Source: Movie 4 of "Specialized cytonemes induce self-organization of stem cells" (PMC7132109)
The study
The authors culture mouse embryonic stem cells (ESCs) as single cells, with trophoblast stem cells or with microbeads carrying Wnt proteins, and use live imaging, inhibitors and knock-outs of Wnt pathway components to study how ESCs make contact with a source of signal.

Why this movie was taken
It is the wild-type (W4 129S6/SvEvTac) member of a set of movies of the cell surface and its protrusions; the others in the set show knock-out lines. The caption mentions no bead, drug or second cell type. Images are high-quality phase images obtained by 3D hologram tomography and shown in greyscale in a single panel; the caption mentions no fluorescent marker, so grey level does not report a particular protein. The printed clock (min:s) runs from 00:00 to 05:08 over 155 frames, which works out at about 2 s per frame. Scale bar 20 µm.

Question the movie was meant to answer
What shape does a single wild-type ESC have, what protrusions, if any, does it carry, and how do shape and protrusions change over a few minutes?

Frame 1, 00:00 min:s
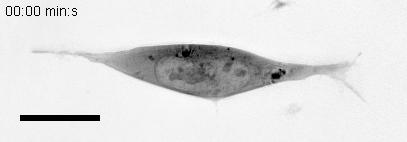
A single mouse embryonic stem cell is spread on its substrate as a spindle, with its cytoplasm drawn into thin processes at both ends. Contrast here comes from optical phase, so darker regions are probably denser or thicker. The large oval nucleus, paler than the surrounding cytoplasm, fills much of the middle and holds several denser bodies, most likely nucleoli and perhaps compact chromatin. The very dense granules beside it and at the base of the forked end are probably lipid droplets or lysosomes.

The cell measures about 80 µm tip to tip and about 13 µm across. One end tapers into a single process of roughly 17 µm; the other narrows to a stalk that splits into two thin branches, and a faint short spike leaves the angular flank beside the nucleus. In other cells, actin polymerisation pushes such protrusions out, while adhesion and myosin tension hold or retract them; none of these molecules is labelled here.

ESCs depend on local signals such as Wnt, and thin protrusions could let a cell reach a source beyond its body. With no bead or partner cell mentioned, this movie probes the wild-type baseline: whether these processes probe and remodel or simply anchor the cell. One frame cannot yet tell which are growing, retracting or stable.

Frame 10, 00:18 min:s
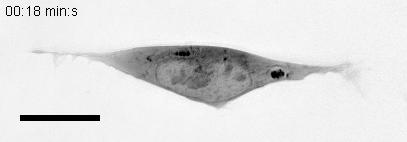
The ESC is actively remodelling its outline within seconds, which makes its processes probing structures rather than fixed anchors. The flank spike first becomes thicker and more distinct, about 4–5 µm long by 6–8 s. By 12 s its base has broadened into a corner of the cell body, and only a faint, tilted thread shows beyond the apex at 14–16 s. That flank now lies about 2 µm farther out, and the nucleus extends into the bulge. Probably actin pushed out a short filopodium-like spike, and cytoplasm then filled in behind it while a last thin filament folded or retracted; a local slackening of cortical tension could give the same corner.

The two poles behave differently. At the forked end, the long branch fades into a faint, veil-like fringe and the short branch withdraws, through retraction, thinning or lifting out of the imaged plane. The opposite process keeps its tip in place, suggesting firmer adhesion, while fine side spikes sprout along its shaft. The overall spindle shape persists.

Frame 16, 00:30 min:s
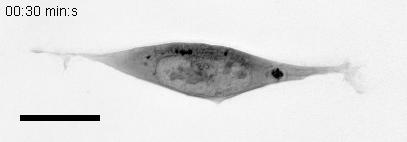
The cell gives back part of its flank bulge while both ends hold, so the earlier outward push was not a lasting advance. The flank corner draws in by about 1 µm, and the opposite margin arches outward by nearly as much. The nucleus becomes more oval and leaves only a thin cytoplasmic point at the corner. Cortical tension probably recentres the body between its attached ends.

At the forked end, the faint fringe condenses into a hooked branch about 7–8 µm long, so that pole is reorganising rather than simply withdrawing. On the opposite process, the fine side spikes give way to one thicker spike about 2–2.5 µm nearer the body. It may have slid along the shaft, or re-formed from the faint web seen at 22–24 s.

Inside, a small granule runs about 3.5 µm toward the unforked end in 4 s, then returns by 30 s. Such bidirectional runs at roughly 1 µm/s suggest microtubule motors.

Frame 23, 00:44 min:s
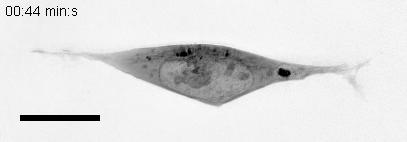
The ESC refills its flank corner, so the withdrawal before 30 s was only a pause. The thin cytoplasmic point stays put until about 36 s. By 40 s denser cytoplasm occupies it and the margins run straight into the apex, which ends only about 0.7 µm farther out. The nuclear side of the cell bulges with it while the opposite margin flattens slightly. The persistent point may be a small adhesion, with cortical tension drawing the margins straight between it and the poles; pressure-driven filling is also possible.

The forked pole regains two arms: a faint second branch appears around 34 s and reaches at least 5 µm, while the hooked branch straightens. The dense granule cluster compacts and shifts about 1.7 µm toward this pole as a shoulder forms on the stalk, perhaps through local cytoplasmic flow or motor transport. The opposite process loses its side spike by 40 s but holds its tip, so short-lived side probes and a stable shaft coexist.

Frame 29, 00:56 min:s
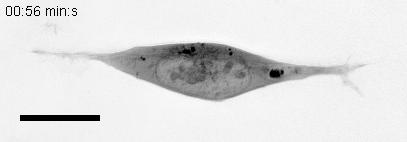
The ESC lets its flank corner go again, and this time the tip itself yields. The apex holds until 48 s, then draws in about 1.4 µm by 56 s, and the sharp corner becomes a blunt curve. No cytoplasmic point remains, which weakens my idea of a persistent adhesion there; any attachment was probably weak and gave way to cortical tension.

At the forked end, the upper branch swings into line with the stalk, a fine new spike appears near its base, and the lower branch becomes thinner and kinked. These branches are being rearranged without much net change in reach, while the opposite process keeps its tip fixed.

The dense granule cluster reverses, moving about 2 µm back toward the nucleus at roughly 0.2 µm/s as the stalk's shoulder smooths out. Granules beside the nucleus shift about 1 µm the other way, so the cell is not simply drifting; local cytoplasmic flow, perhaps with motor transport, is more likely.

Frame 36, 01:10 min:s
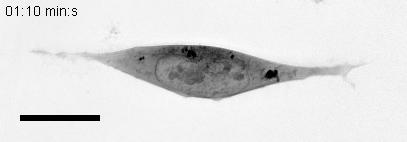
The ESC now holds its nuclear flank at two points instead of one. A second corner begins to show at about 01:00 and is distinct by 01:06, some 8 µm from the first toward the unforked end. The old apex meanwhile sharpens again into a small thin tip at nearly the same place, with a straighter margin between the two. Two weak attachments under cortical tension would give this outline, so I dropped the adhesion idea too quickly; two small actin-driven protrusions remain possible. The opposite margin flattens, drawing in about 1 µm toward the forked end.

At the forked pole, the lower branch shortens from about 7 to 4–5 µm, mostly after 01:04, and the fine spike disappears. The branch in line with the stalk keeps its reach, so this cell withdraws individual branches selectively.

The opposite process holds its tip while its shaft becomes beaded, perhaps from uneven cytoplasm or membrane tension. The dense granule cluster turns and creeps another 1 µm toward the nucleus, more slowly than before.

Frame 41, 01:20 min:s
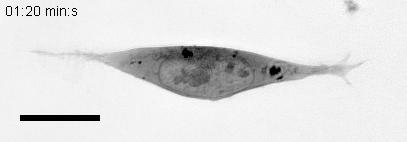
The ESC regrows a branch at its forked pole, which now carries three arms. A short spike appears beside the stalk by 01:14, roughly 2–3 µm long, and reaches about 4–5 µm by 01:20 while leaning outward. The lower branch straightens without much change in reach, and the middle branch holds. A faint web joins their bases, so actin-driven spikes may be arising from a small lamella. The growth, about 0.3 µm/s, is quick for a filopodium, so part of the new arm may have swung into view.

On the flank, the second corner blurs into a smooth bulge by 01:18 while the older apex stays put but blunts. If these were attachments, only the older one is holding; cytoplasm filling the gap would look similar.

The nucleus and the dense granule cluster both shift about 1 µm toward the forked pole, while granules above the nucleus move about 1 µm the other way. A rod-like piece separates from the cluster by 01:20, showing that the cluster is a loose group. The opposite process smooths its beads and keeps its tip.

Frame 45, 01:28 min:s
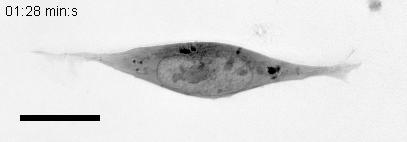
The ESC replaces separate spikes at its forked pole with a small sheet. The notch between the middle and lower arms fills from about 01:24, and by 01:28 a pale veil spans it. The middle arm ends roughly 2 µm shorter and the lower arm is little more than a corner of the veil. This supports the idea of spikes arising from a lamella: thin cytoplasm, probably with branched actin, may be spreading between them, though arms folding together could look similar. The upper arm's tip lies over 1 µm farther out, but its base has faded, probably because it is very thin or out of the imaged plane.

The cell body bows away from the flank corner: the opposite margin bulges by nearly 1 µm while the corner retreats about 0.5 µm and rounds off, suggesting it holds only weakly under cortical tension.

The granule group above the nucleus flattens along the cortex and sheds a piece by 01:28, while the rod-like piece at the stalk closes up on its cluster. The unforked process keeps its tip.

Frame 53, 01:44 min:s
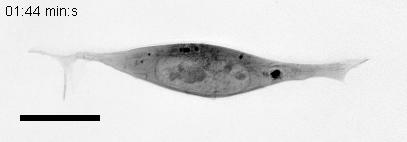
The ESC turns its quieter pole into a branching one: the unforked process now carries a side branch about 10 µm long. It rises from a small triangular web of thin cytoplasm where a faint haze already lay at 01:28. Its outer part shows first, at 01:36, already about 9 µm from the shaft, and the web and the rest sharpen afterwards. A thin, hardly visible sheet or filament therefore probably condensed or settled into the imaged plane, rather than a filopodium growing from the shaft. The main tip also reaches about 1 µm farther, so this process is less fixed than I described.

At the forked pole, the veil and arms consolidate into a broader fan with a concave edge between two corners. The upper corner extends about 2 µm into a denser tip by 01:42, while the separate upper arm is lost, probably folded into it. Fine lengthwise streaks suggest actin bundles, and the inward-curved edge suggests tension between two attachments.

The flank corner is now a smooth curve, so any hold there has gone.

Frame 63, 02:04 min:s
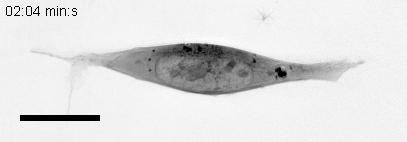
The ESC first fills its fan with cytoplasm, then drains part of it. From 01:44 to about 01:54 the fan's neck thickens from roughly 3 to over 4 µm and the optical signal of this pole rises by about a third, while the dense cluster moves about 2 µm the same way. After 01:58 both reverse: the signal falls by roughly a sixth, the fan's lower corner draws back 1–2 µm, and the cluster eases back. The shared timing suggests cytoplasmic flow, perhaps driven by cortical contraction, rather than growth at the edge alone. The upper tip holds until 02:00, then loses about 1 µm and frays, suggesting firmer adhesion there.

At the other pole, the side branch opens into a pale ribbon with two edges at 01:48–01:50, then becomes a single thread by 01:54, its visible tip about 3 µm farther out. A folding sheet or paired filaments would fit, though defocus could mimic two edges. Any later growth is hidden behind the scale bar. Its web slides about 2 µm toward the body, perhaps pulled by tension in the shaft.

The dense cluster also loosens into separate granules. A granule beside the nucleus covers about 2 µm toward the fan in 4 s, then slows, as motor transport might. The nuclear flank draws in slightly.

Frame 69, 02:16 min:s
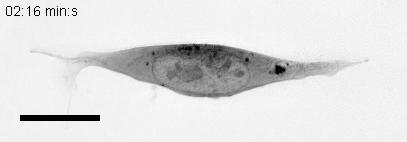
The ESC collapses its fan into one tapered process, continuing the retreat at that pole. The lower corner draws back nearly 3 µm, mostly after 02:10, while the upper tip advances about 1 µm by 02:08 and then holds. This supports firmer adhesion at the upper tip, with myosin tension probably pulling in the less anchored edge.

At the opposite pole, dense cytoplasm advances about 3–4 µm along the shaft, and by 02:12 its margin forms a smooth arc into the side-branch web. Such an inward curve fits tension between the body and an attached branch. By 02:16 a faint thread emerges beyond the scale bar, about 17 µm from the shaft; it may have grown or just become visible. The main tip stays put.

The nucleus shifts about 1 µm toward this pole and a nearby granule nearly 2 µm, while the dense cluster hardly moves. Another granule vanishes from beside the nucleus as a similar one appears about 4 µm away at the flank by 02:12, possibly a fast motor-driven run.

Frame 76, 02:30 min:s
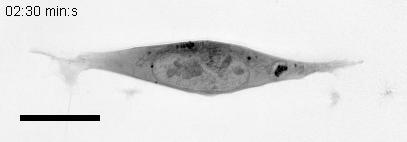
The ESC keeps moving cytoplasm toward its unforked pole while its former fan pole withdraws. The fan's tapered process narrows and its tip retreats steadily by about 1.5 µm, so the upper tip I called firmly adhered is now slipping or retracting, probably under actomyosin tension.

At the opposite pole, dense cytoplasm fills the base of the shaft and gives it a blunt front with a small pale lip. The side-branch web thickens, while the thread below it persists and the main tip stays put. A branch that survives while its base fills may be gaining adhesion, though adhesion sites are not visible here.

Mostly after 02:24, the margin opposite the flank bows out by nearly 1 µm, and the flank's broad curve sharpens to a single blunt apex, giving straighter sides. Redistributed cortical tension or pressure could do this. Fine specks sharpen over the nucleus, probably organelles in overlying cytoplasm or a nuclear fold, though focus may contribute. Specks drifting freely outside are probably debris, not protrusions.

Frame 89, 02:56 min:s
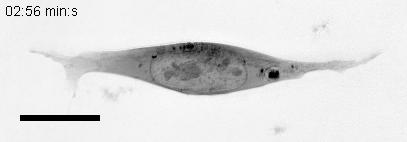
The ESC reverses the retreat at its formerly forked pole and sends that process out about 5 µm, so the withdrawal before 02:30 was temporary. The tip hardly moves until 02:38, then gains nearly 2 µm as fine spikes fray from it by 02:44. A faster push of about 4 µm between 02:48 and 02:52 carries a faint brush of filaments outward, which becomes a single curved, tapered tip by 02:56. Actin-driven filopodia probably led and then bundled, although very thin filaments becoming visible would exaggerate the speed.

The opposite pole keeps filling at the same time: its optical signal rises by about 15%, and cytoplasm thickens the junction between shaft and web. The main tip holds, while the free part of the web narrows to a short spike and its distal thread fades. The body is therefore taking over the base of this branch as its outer part retracts or leaves the imaged plane.

A granule beside the nucleus runs about 3 µm toward the dense cluster in 4 s, then nearly stops, consistent with motor transport. The cluster compacts and drifts nearly 2 µm toward the nucleus, opposite to the tip's advance, so the cell's contents are not following the protrusion.

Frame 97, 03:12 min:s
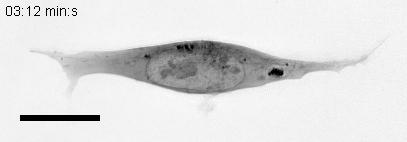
The ESC sends cytoplasm into its unforked pole while it keeps extending the other, formerly forked one. At the unforked pole, optical signal rises by about a fifth, the dense front advances about 3 µm, and the web becomes part of a broad, tapering cell end with a smooth inward-curved edge toward the main tip. That edge fits cortical tension between two held points. The main tip stays put, a short spike appears on its outer side and is lost by 03:12, and the side branch persists with a thread that shows only intermittently.

The formerly forked pole moves its tip nearly 5 µm, mostly after 03:04, because the process bends sharply at an elbow and its outer part swings away from the cell axis. That part is also about 2–3 µm longer, so actin-driven growth probably accompanies the swing. A starburst touching the tip at 03:02 is drifting debris, which raises the possibility that debris contributed to the brush of filaments I described earlier.

The granule near the dense cluster vanishes by 03:06 as the cluster elongates and gains a small lobe. It may have joined by a motor-driven run, although a pale body remaining near its old position could be the same granule out of focus. The nucleus shifts nearly 1 µm away from the advancing tip, in the same direction as the cytoplasm.

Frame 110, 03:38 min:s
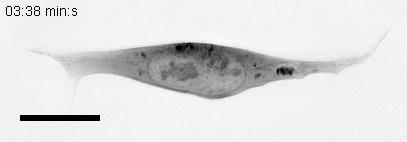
The ESC moves the dense cluster toward its advancing pole, although the nucleus keeps its lengthwise position and granules on the nucleus's other side drift the opposite way. The cluster travels about 2 µm, fastest between 03:24 and 03:30, and loosens into separate granules. A small granule between it and the nucleus moves about 2–3 µm in the same direction, whereas two granules beside the unforked end of the nucleus shift roughly 1–1.5 µm away from it. Local flow or motor transport, rather than one cell-wide stream, is therefore likely. The pole's bent tip gains only another 1–2 µm as its elbow steepens, so extension is slowing.

The margin across the nucleus from the cortical granules first shows a small point at 03:16, then bulges by about 1 µm from 03:30; the nucleus fills the bulge while the opposite margin flattens. A local protrusion followed by cytoplasmic filling fits, as would cortical slackening.

At the unforked pole, the side branch thins from a spike to a thread reaching about 2 µm farther, while the main tip holds. The pale body near the cluster sharpens into a granule, making defocus likelier than the joining run I suggested.

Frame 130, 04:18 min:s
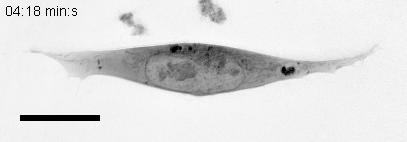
The ESC now pulls back the pole it had been extending, while its dense cluster and its single granules move in opposite directions. The bent tip holds until 03:44, then retreats in steps, by 03:52 and again by 04:12, ending nearly 5 µm from its start as the elbow relaxes into a smooth curve. Actomyosin tension probably straightens a weakly attached process.

The dense cluster moves toward that retreating pole: its darkest part jumps about 2.5 µm tipward by 03:48, stays there until about 04:00, then returns more than halfway as it compacts, for a net gain under 1 µm. A granule beside the nucleus travels about 11 µm toward the unforked pole instead. It runs at roughly 0.3–0.5 µm/s, stalls and slips back slightly from 03:58 to 04:02, moves on as two pieces, then slows to a stop by 04:18. The cortical granules above the nucleus drift over 1 µm the same way. Such opposed, stop-and-go movements fit selective motor transport along microtubules better than bulk flow.

At the unforked pole, the side-branch thread fades by about 04:04 and its web broadens into a thin scalloped edge, while the main tip holds. The thread may have retracted into this lamella, or left the imaged plane.

The bulged margin draws in slightly, and its apex shifts about 3 µm toward this pole, straightening the side behind it, as redistributed cortical tension would.

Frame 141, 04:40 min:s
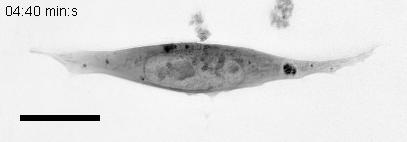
The ESC splits its transported cargo: the two granules that had just stopped at the unforked pole now move apart, so that halt was only a pause. One travels nearly 4 µm toward the tip and the other about 2 µm back toward the nucleus, mostly by 04:36. Opposite directions within one process argue against bulk flow and favour separate motor-driven movements. At the other pole, a small granule moves about 3 µm tipward, while the dense cluster loosens into distinct granules with almost no net travel.

The margin below the nucleus loses its single apex. Dense cytoplasm draws in by nearly 1 µm, leaving a pale fringe from 04:22 and a second small point from 04:28, about 5 µm apart by 04:40. These may be weak attachments left as the cortex pulls in, or new actin-driven protrusions.

Both main tips hold. The unforked pole's scalloped web smooths and draws in by 1–1.5 µm, so partial retraction continues there.

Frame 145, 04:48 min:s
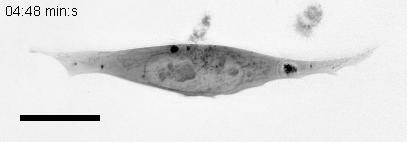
The ESC refills the margin below its nucleus and sends both transported granules tipward again at the unforked pole. Dense cytoplasm occupies the pale fringe and moves the margin out by nearly 1 µm, mostly by 04:48, while the opposite margin flattens slightly. The two small points remain at its edges, now about 6–7 µm apart. Contents returning between persistent points fits weak attachments better than new protrusions, with cortical tension and pressure probably moving the body between them.

The leading granule runs about 2 µm by 04:42, then nearly stops. The other first shifts sideways across the process, then drifts tipward, about 1.7 µm in all, so its move toward the nucleus was only temporary. Such reversals remain consistent with motor transport, although local flow may contribute.

The side-branch web sharpens into a corner almost 1 µm farther out, so its retraction has paused. Both main tips hold, and the dense cluster compacts and loosens again without travelling.

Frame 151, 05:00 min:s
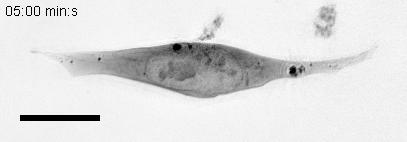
The ESC merges its two holding points below the nucleus into one rounded apex, so those attachments, if they were attachments, were short-lived. Both points are still visible until about 04:56, then the margin bulges smoothly between their former sites by 04:58. The opposite margin also bows out slightly, so the body becomes a little taller around the nucleus. Release of weak adhesions, with cortical tension and pressure rounding the surface, would fit.

The dense cluster creeps about 1 µm toward the formerly forked pole, and by 05:00 a smaller group separates about 2 µm ahead of it, again showing loose association.

At the unforked pole, the leading granule jumps back about 2 µm by 04:52, then moves about 3 µm tipward by 04:56 and stalls, while the trailing one crosses the process by nearly 2 µm. Their different paths still favour separate motor-driven movements. The web's corner blunts slightly, but both main tips hold.

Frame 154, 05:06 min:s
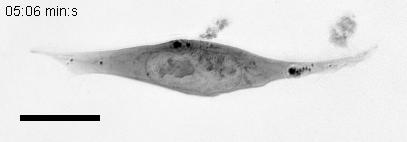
The ESC strings out its dense cluster into a line of separate granules, extending the loosening that had just begun. By 05:04 four or five granules trail tipward in single file, the foremost about 1.3 µm farther out, and by 05:06 they have stopped while the main mass stays put. Such a file could reflect alignment along a microtubule, with motors pulling individual granules, although gentle flow in the narrow process could also line them up.

At the unforked pole, the leading dark granule stays within about 0.5 µm of its place, whereas a smaller one lying about 2.5 µm ahead of it comes back about 1.4 µm toward the nucleus by 05:04. The trailing granule recrosses the process by nearly 1 µm, so neighbouring granules move independently. The web's corner becomes paler and less distinct, probably as its cytoplasm thins.

Around the nucleus, the body bows by about 0.5–0.8 µm toward the cortical granules while both tips hold. A floating clump lies against or over that same margin, so outside contact may contribute to the bow, but no protrusion forms toward it. Late in the movie, this wild-type cell still combines anchored ends with a shifting middle and mobile cargo.

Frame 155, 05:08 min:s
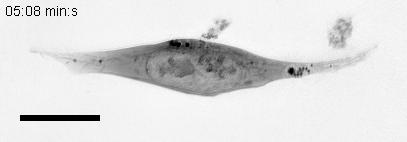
The ESC keeps its outline while its organelles rearrange within a single 2 s interval. The compact dense body above the nucleus becomes a two-lobed file, reaching about 1 µm farther along the cortex toward the unforked pole, while its smaller neighbour hardly moves. This is probably a loose group of granules sliding apart, although a stacked pair turning into view would look similar. The leading dark granule at the unforked pole moves nearly 1 µm toward the nucleus, while the smaller one ahead of it stays put. At the other pole, the file of granules becomes staggered without advancing, which weakens my suggestion that they were aligned on one microtubule. Specks over the nucleus sharpen, perhaps partly through focus.

Both tips hold. Over five minutes, this wild-type ESC stays a spindle with two long polar processes, whose branches, fans and threads form and withdraw within tens of seconds. That behaviour fits actin-driven probing from partly anchored ends, but no signal contact was tested here.

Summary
This wild-type ESC stays a spindle throughout, probably because adhesion at its poles balances cortical tension while actin-driven protrusions remodel its edges. None of these molecules is labelled. The flank spike at 00:00 becomes a corner of the body within 12 s, and that margin then repeatedly draws in and refills. The forked pole loses and regrows branches, forms a veil and fan from 01:28 to 01:44, fills with cytoplasm until about 01:58, then drains and collapses into one tapered process by 02:16. It retreats until 02:30, pushes out and bends from 02:38 to 03:38, partly withdraws by 04:18, then holds.

The unforked pole keeps its main tip almost fixed but gains a side branch by 01:36–01:44, whose thread fades by about 04:04, leaving a broad web. Cytoplasm moves into this pole: the part nearest its tip holds about 3% of the cell's optical signal until 01:28 and over 9% by 03:12, while the whole-cell total changes by only a few per cent, so a thin process becomes a broad, tapering end. Granules pause, reverse and pass in opposite directions, as motor transport might produce. The cell therefore combines persistent poles with mobile edges and contents.

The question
The single ESC is an elongated spindle, about 83 µm tip to tip at 00:00 and 87 µm at 05:08, with a long process at each pole. Short-lived spikes, branches, veils and threads arise mainly from these processes. The frames at 00:00, 01:10, 02:16, 04:18 and 05:08 show the spindle persisting while a forked pole becomes single and the other broadens as it gains, then largely loses, a side branch. The movie answers clearly for this cell's shape and partly for its protrusions, because the thinnest ones may leave the imaged plane. One cell cannot represent the line. The wild-type cell filmed with a Wnt bead begins with a similar spindle and branching processes, but an LRP5 knock-out cell in the set also has two changing polar processes, so having them does not by itself mark the wild type. Function and Wnt dependence are untested here.

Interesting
First, the nucleus shifts about 2 µm toward the unforked pole while the dense granule cluster ends about 4 µm the other way, more than doubling the gap between them. Much of the cluster's shift comes between 03:22 and 03:50. Separate mechanical or microtubule control could explain this; I am confident of the separation, not the cause. Tracking nucleus, centrosome and lysosomes during mild nocodazole or dynein inhibition would test it.

Second, the side branch appears far from the shaft before its base sharpens, and its web outlasts its thread. It may be a condensing sheet or retraction fibre rather than a growing filopodium. My confidence is low to moderate; membrane and F-actin labels with fast volumetric imaging would distinguish these.

Third, the margin beside the nucleus repeatedly withdraws and refills between small points. Weak adhesions may form and fail under cortical tension. My confidence is moderate for the repetition, low for adhesion; labelled paxillin, TIRF imaging and blebbistatin would test this.

